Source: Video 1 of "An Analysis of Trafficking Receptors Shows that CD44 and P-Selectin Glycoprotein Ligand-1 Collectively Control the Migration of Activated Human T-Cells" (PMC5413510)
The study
The authors look for glycoproteins on activated human T-cells that bind E-selectin, an adhesion molecule of inflamed endothelium, and test the candidates by blotting, binding kinetics, siRNA knockdown and flow assays.

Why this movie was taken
It is a blot rolling assay. CD44 immuno-purified from activated human T-cells was run on a gel, blotted, stained with anti-CD44 antibody (2C5) and made transparent with 10% glycerol. The membrane was put in a parallel plate flow chamber, and CHO cells expressing E-selectin (CHO-E) were perfused over it at 0.5 dyn/cm2 with 2 mM calcium. A companion movie uses PSGL-1. Cells were tracked in Imaris; the red spheres and coloured lines appear to be its cell markers and tracks (not explained in the paper), with a Time colour bar from blue (early) to red (late). One field, 1 frame per s, printed clock 0 to 60 s, played at 5 frames per s. Scale bar 100 µm.

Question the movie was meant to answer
Do E-selectin-bearing cells interact with CD44 under flow, and if so, how do they move and how fast?

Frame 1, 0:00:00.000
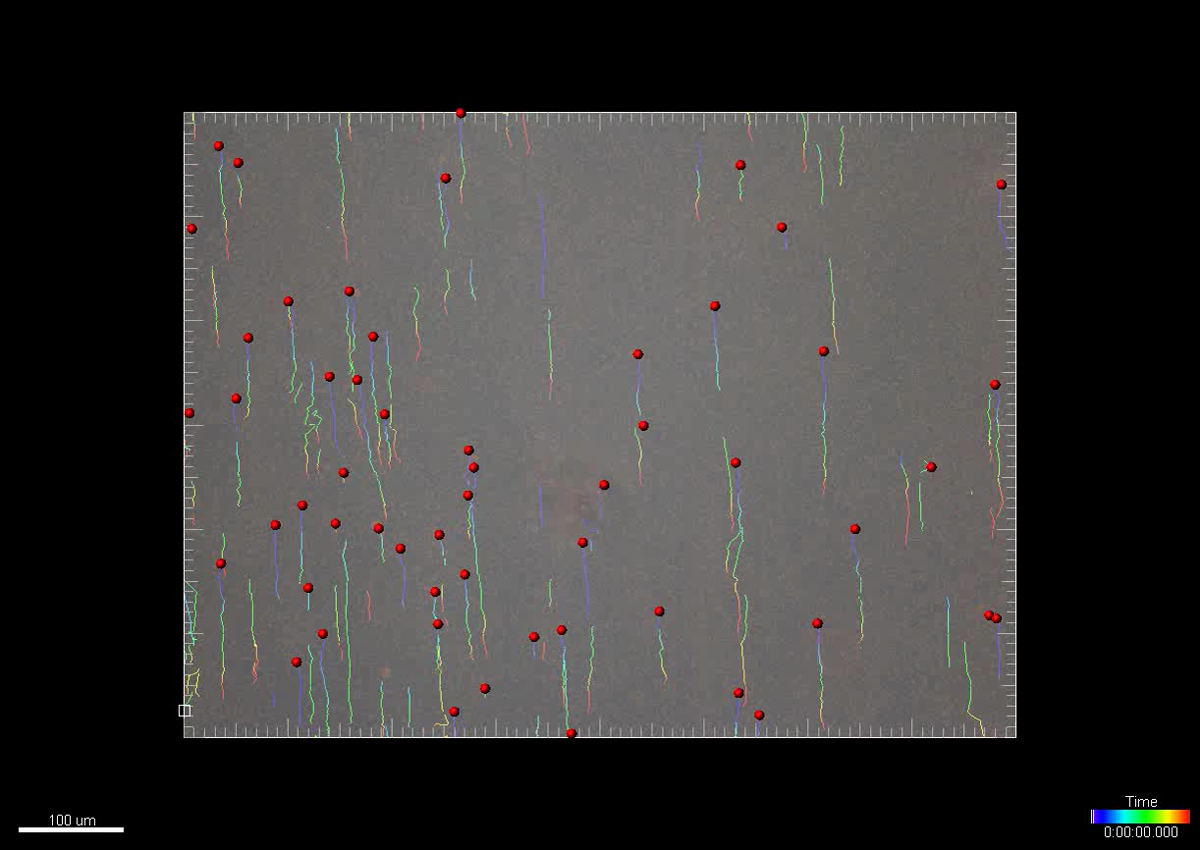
In inflamed vessels, endothelial E-selectin catches passing leukocytes by binding sialylated, fucosylated glycans such as sialyl Lewis X on their glycoproteins. The selectin's lectin domain needs calcium, supplied here at 2 mM. Its bonds form and break quickly, so under flow a cell can be held at its trailing edge while new bonds form in front, and it rolls. This assay reverses the geometry: CHO cells carry the E-selectin, and CD44 from activated T-cells is fixed on the blot. It asks whether T-cell CD44 carries glycans that can support rolling at 0.5 dyn/cm².

At time zero, about fifty tracked CHO-E cells are already at the membrane, singly and more densely on one side, perhaps because ligand or cell delivery is uneven. The tracks of the whole minute are drawn in advance, so they preview the motion: mostly parallel, running from early to late in one direction, presumably that of flow. Many cover only about 50–200 µm. A free cell near the wall at this shear should move at roughly a few hundred µm/s (my estimate), so these cells are probably tethered and rolling. One frame cannot show speed, and without a CD44-free region it cannot show that CD44 is responsible.

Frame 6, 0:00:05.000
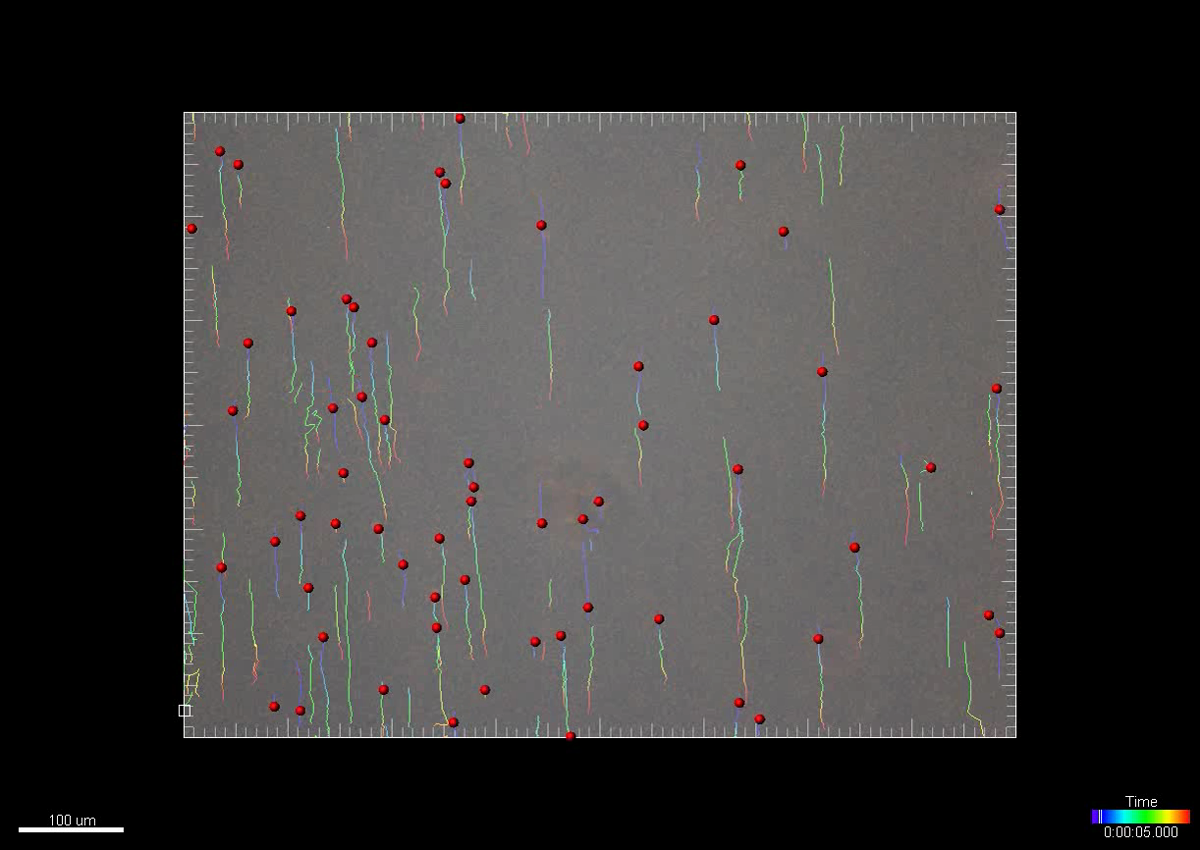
E-selectin on the CHO-E cells is holding them against the flow while letting most creep forward, as expected when trailing bonds break and new ones form ahead. Nearly all the moving cells travel the same way, confirming the inferred flow direction, commonly at about 1-4 µm/s, some 100-fold below my free-flow estimate.

Speed varies between cells and over time. Several stay put for all 5 s, and of two touching cells one stays while the other advances about 14 µm, so the difference is probably in local CD44 density or bond number rather than bulk flow. One cell covers about 33 µm in the first second, then 16, 9, 4 and 1 µm in the next four, a progressive braking that would fit a gradual gain of bonds.

About seven cells newly appear, most well inside the field, and none clearly disappears. They are probably fresh captures from flow, although delayed detection by the tracker is possible. Stationary cells could be firmly bonded or nonspecifically stuck; this interval cannot distinguish these.

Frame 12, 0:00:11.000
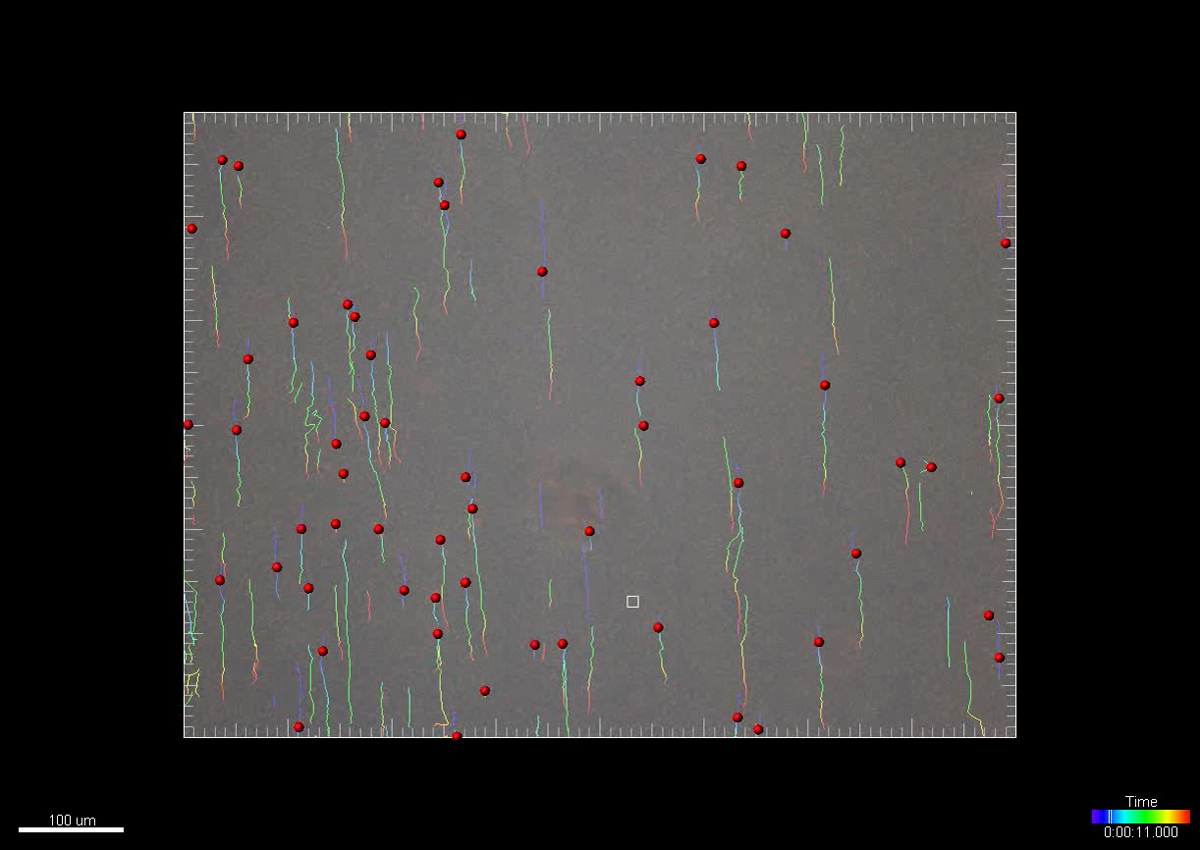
The E-selectin bonds are turning over on a scale of seconds, so rolling is uneven and adhesion reversible. Most moving CHO-E cells still creep downstream at about 0.5-4 µm/s, but individual cells change speed. One covers roughly 32 µm in 2 s, almost halts for a second, then creeps on at about 3-5 µm/s. Another creeps at 1-2 µm/s for about 4 s, then advances about 28 µm in the last 2 s. Gaining or losing a few load-bearing bonds, or crossing patchy CD44, could probably do this.

Losses now exceed captures. About six cells vanish well inside the field, several of them after rolling, while only about three arrivals persist, and one of those lies so close to an existing cell that it may be the same object. Known selectin behaviour suggests that the last bonds of the lost cells broke and flow carried them off, although the tracker could have lost them; at 1 frame per s, release itself is not seen.

About ten cells hardly move for 6 s. That shows stable attachment, but still not whether E-selectin or nonspecific sticking holds them.

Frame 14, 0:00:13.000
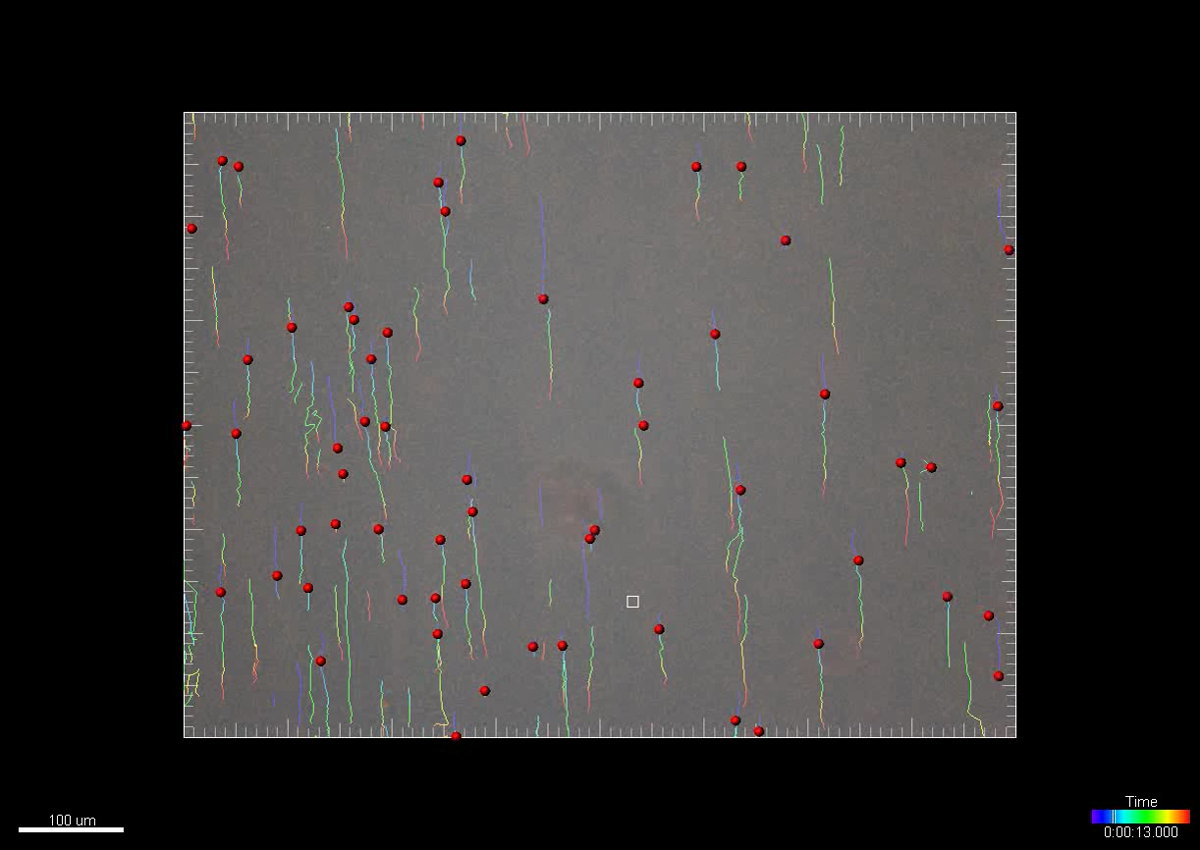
The E-selectin bonds keep regulating each CHO-E cell separately, so neighbours in the same flow move differently. Most moving cells still advance about 1-4 µm/s, but one speeds up from about 9 to 17 µm/s, another slows from about 14 to 5 µm/s, and a third pauses for a second, then steps about 10 µm. These moves would fit a few load-bearing bonds breaking or forming, with the cell remaining tethered; uneven CD44 could contribute. Nearly half of the cells advance no more than 2 µm in these 2 s.

Captures probably resume: two cells newly appear well inside the field, and one stays within about 1 µm over the next second, as if bonds formed quickly on contact. A third marker appears about a cell diameter from an attached cell, but only about 10 µm from where another cell was last marked 2 s earlier. It is probably that same cell, missed for one second, so one of the earlier losses was probably no release. The only clear loss is at the downstream edge, probably an exit rather than detachment.

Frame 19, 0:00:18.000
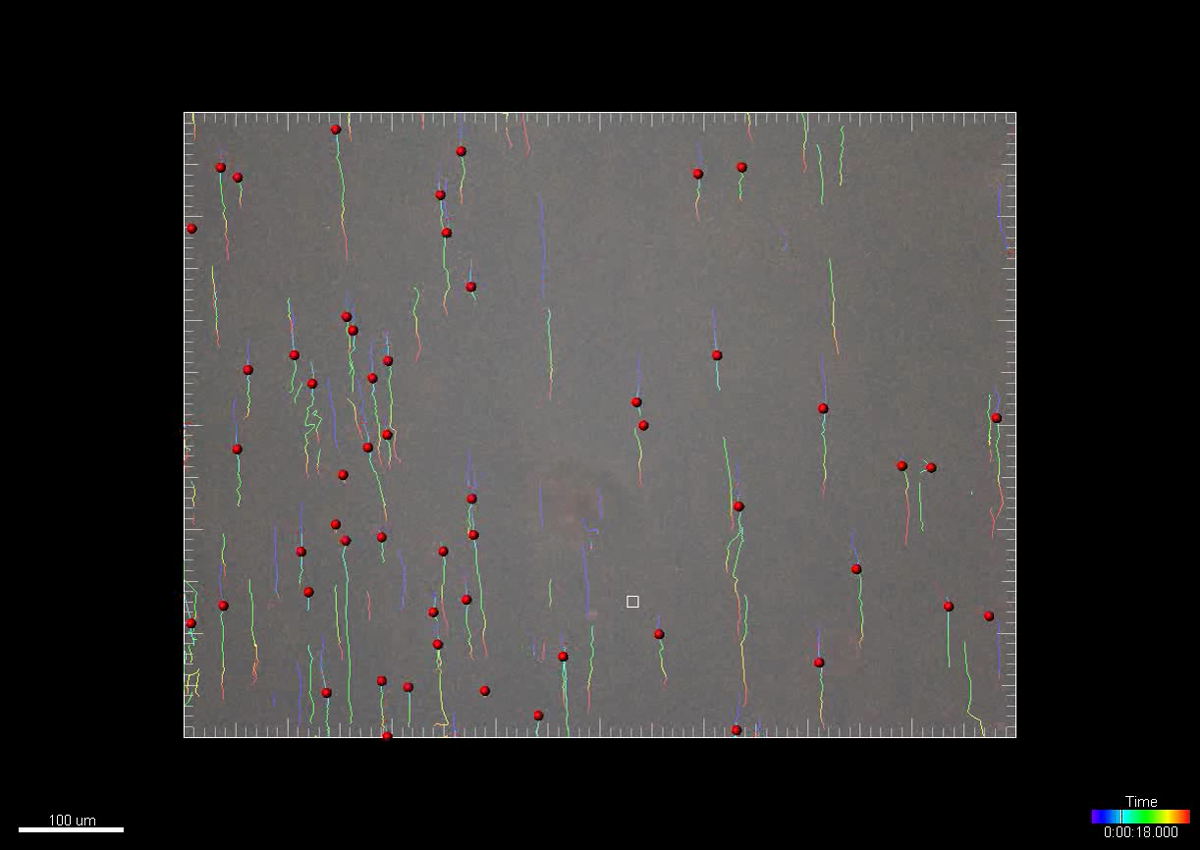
The E-selectin bonds still turn over, and the CHO-E cells switch among rolling, pausing and probable release. Most continuing cells creep downstream at about 1-4.5 µm/s. One advances about 15 µm in the last second after moving only a few µm in the previous four, while about eight barely move.

Losses run ahead of captures until 17 s, when marked cells reach a low of 53; then five cells appear inside the field in the last second. Over the whole interval about seven cells vanish inside the field without returning nearby and about seven appear. Two arrivals lie about 58 and 78 µm directly downstream of cells lost in that same second, perhaps by release and recapture, though their identity is unproven. Another appears about a cell diameter from a stationary cell, so capture may have been helped by it.

Three more cells drop out for one second and reappear about 7, 11 and 14 µm farther downstream. These were probably tracking misses, so some earlier losses and captures may be too.

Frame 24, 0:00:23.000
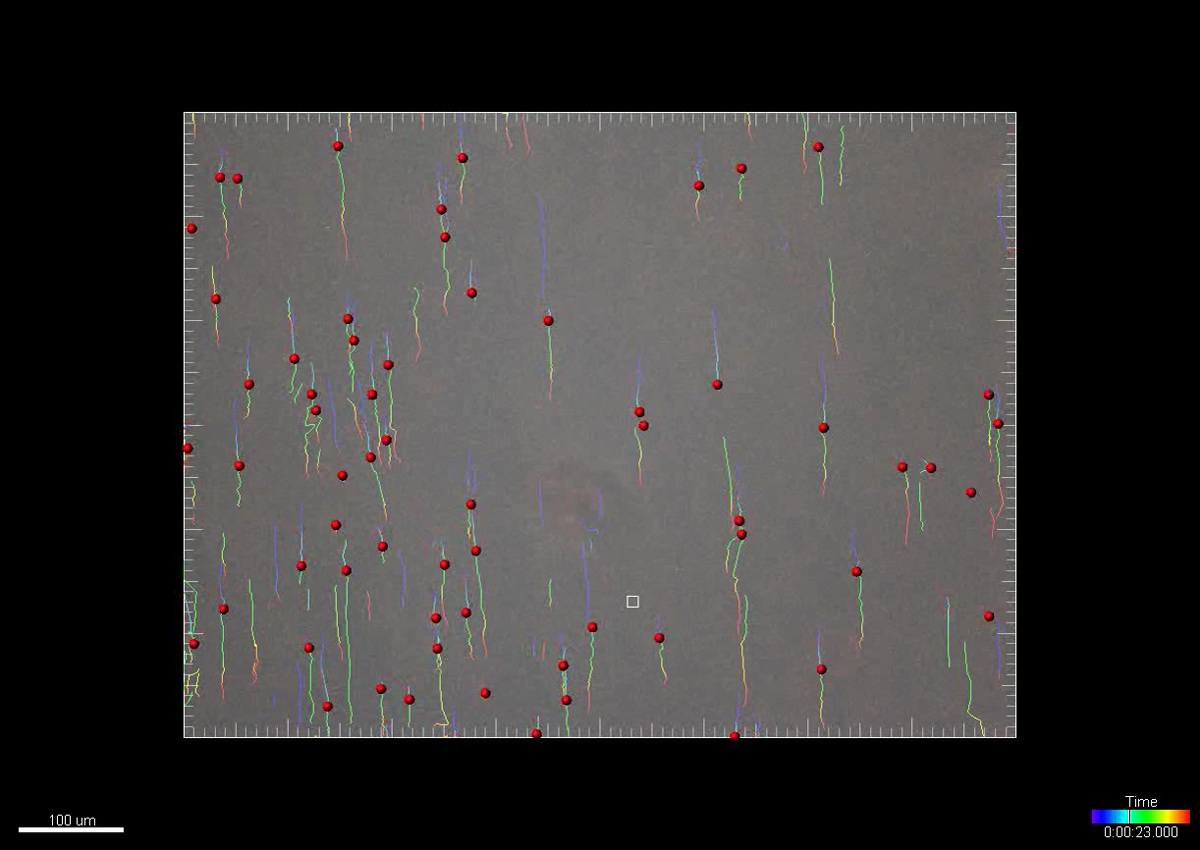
The E-selectin bonds now retain more CHO-E cells than they release. About ten cells newly appear while only one clearly drops out inside the field, and its drawn track continues downstream, so even that may be a tracker gap. Most continuing cells roll at about 0.5-3 µm/s and roughly a dozen stay within 2 µm.

One cell captures the on-off character of these bonds. It rolls, holds almost still for about 2 s, then its track ends and a cell appears some 30 µm directly downstream a second later, again creeping. Release and rapid recapture would explain this, though identity is unproven.

Three arrivals appear just downstream of attached cells. In other selectin assays, attached cells help recruit followers through collisions or disturbed flow; a CD44-rich patch would do the same. One arrival starts about 8 µm from its neighbour and rolls to about 33 µm away in 4 s, so these are two cells, perhaps a doublet first counted as one.

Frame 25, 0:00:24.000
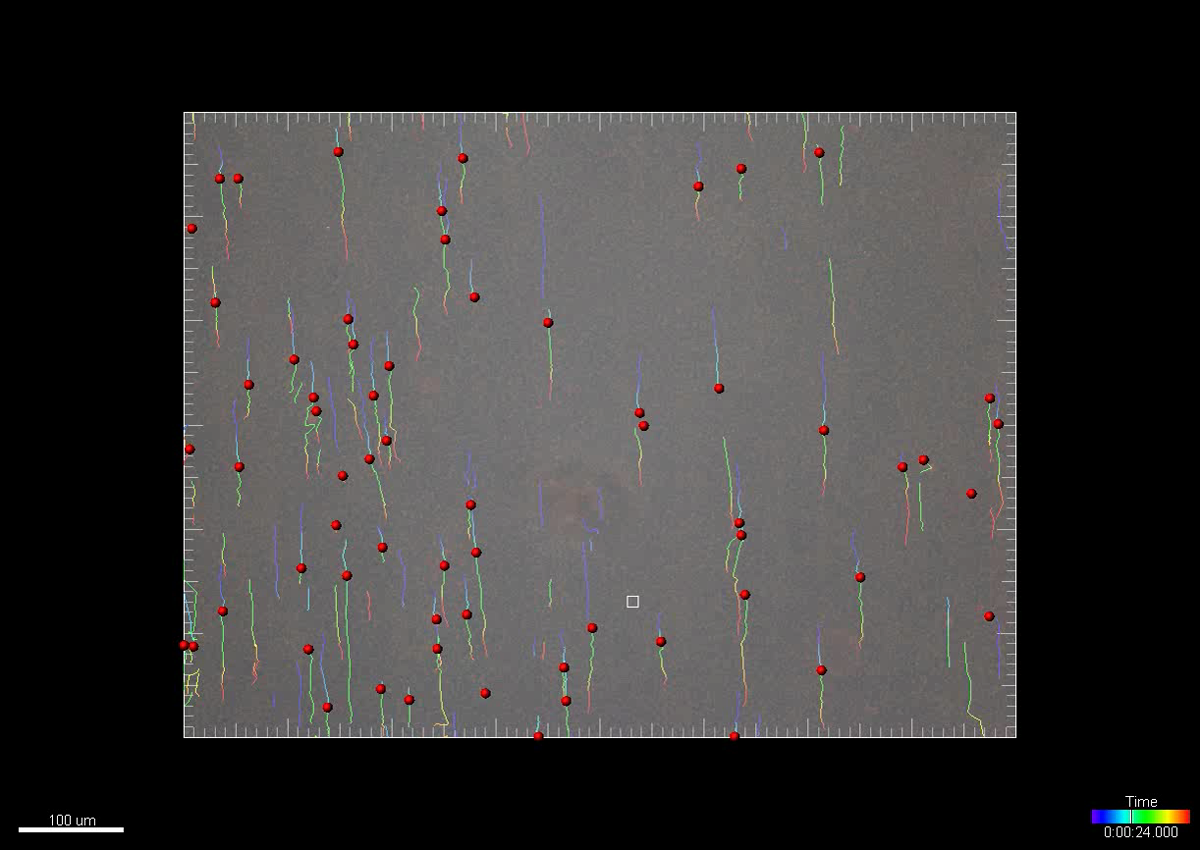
The E-selectin bonds hold every CHO-E cell marked a second ago, and nothing is clearly lost. Individual bonds may still be breaking, as long as others keep each cell tethered. The moving cells roll downstream at about 1-5 µm/s, and about half advance no more than 1 µm. Close neighbours still differ: in one nearby pair, one cell advances about 4 µm while the other barely moves, so local bonding probably sets the speed more than bulk flow.

One cell newly appears about 55 µm downstream of a slow-moving pair. It is probably a capture from flow, as no marked cell vanished that could account for it. A second appears at the side edge, where partial visibility makes capture uncertain.

One marker, on a cell that had been motionless since 0 s, shifts about 7 µm upstream and a similar distance sideways. Selectin bonds resist flow but would not propel a cell against it. A faint object still lies where the cell had been, so the tracker has probably switched to a newcomer arriving against its upstream side.

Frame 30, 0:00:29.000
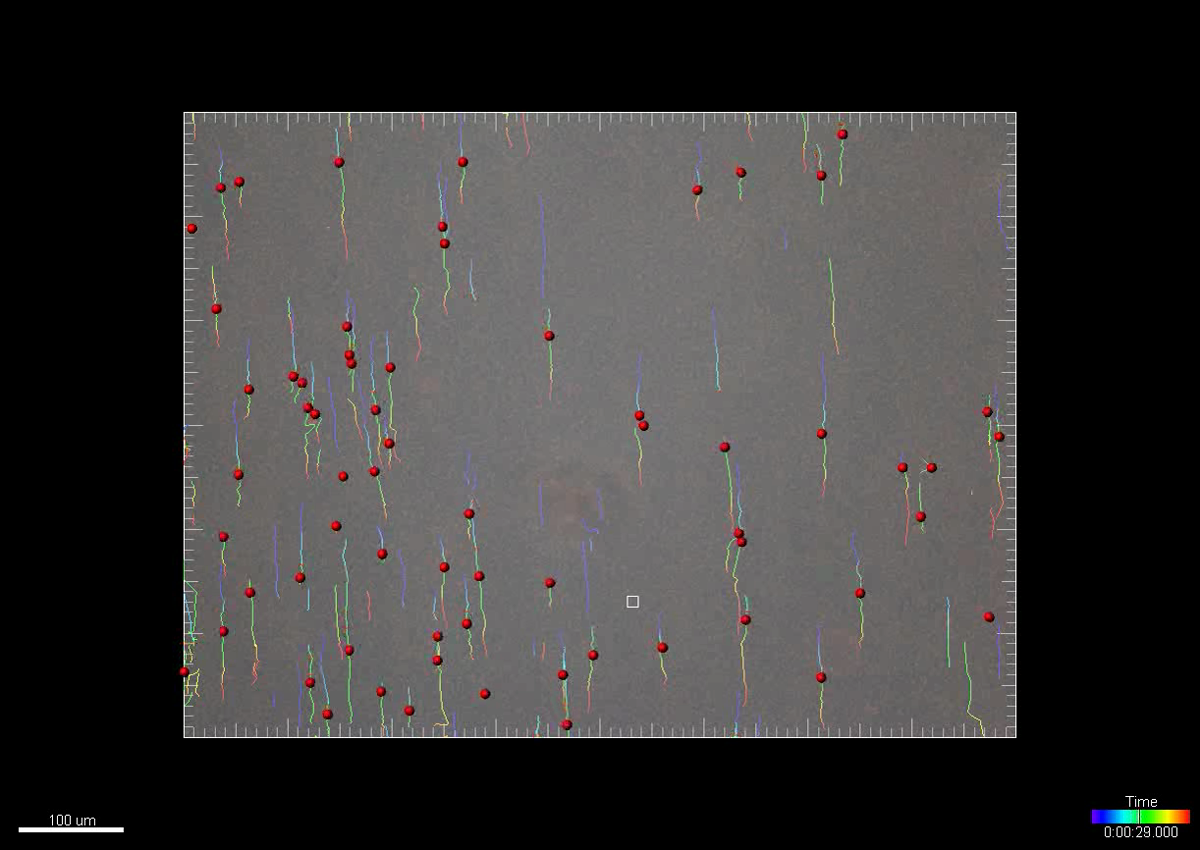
E-selectin on the CHO-E cells keeps exchanging bonds with the blotted CD44, so rolling is stepwise. One cell creeps about 2 µm, then covers roughly 35, 15, 2 and 18 µm in successive seconds without being lost. The slow steps probably reflect several bonds sharing the load, the fast ones a loss of most of them. Most others still creep at about 0.5-4.5 µm/s, while about eight barely move.

The marker that shifted upstream at 24 s resolves into two cells. The motionless one is marked again in its old place at 27 s, while a newcomer slides past its side, covers about 25 µm in one second, then slows to about 2-3 µm/s. A bound cell was probably met in passing and its neighbour then braked by its own bonds.

Three cells lost inside the field had been almost still beforehand, which strengthens the earlier point that a pause is not permanent sticking. One vanishes as another appears about 45 µm directly downstream and rolls on at roughly 4-5 µm/s, consistent with release and recapture within a second, though identity is unproven.

Three other cells appear away from neighbours and stay; one advances about 12 µm, then halts, as if gaining bonds. Two more markers appear about 8-11 µm from existing ones, so these may be split detections. But a roller that has come some 60 µm since 0 s now lies within 10 µm of a stationary cell, so two cells can be that close.

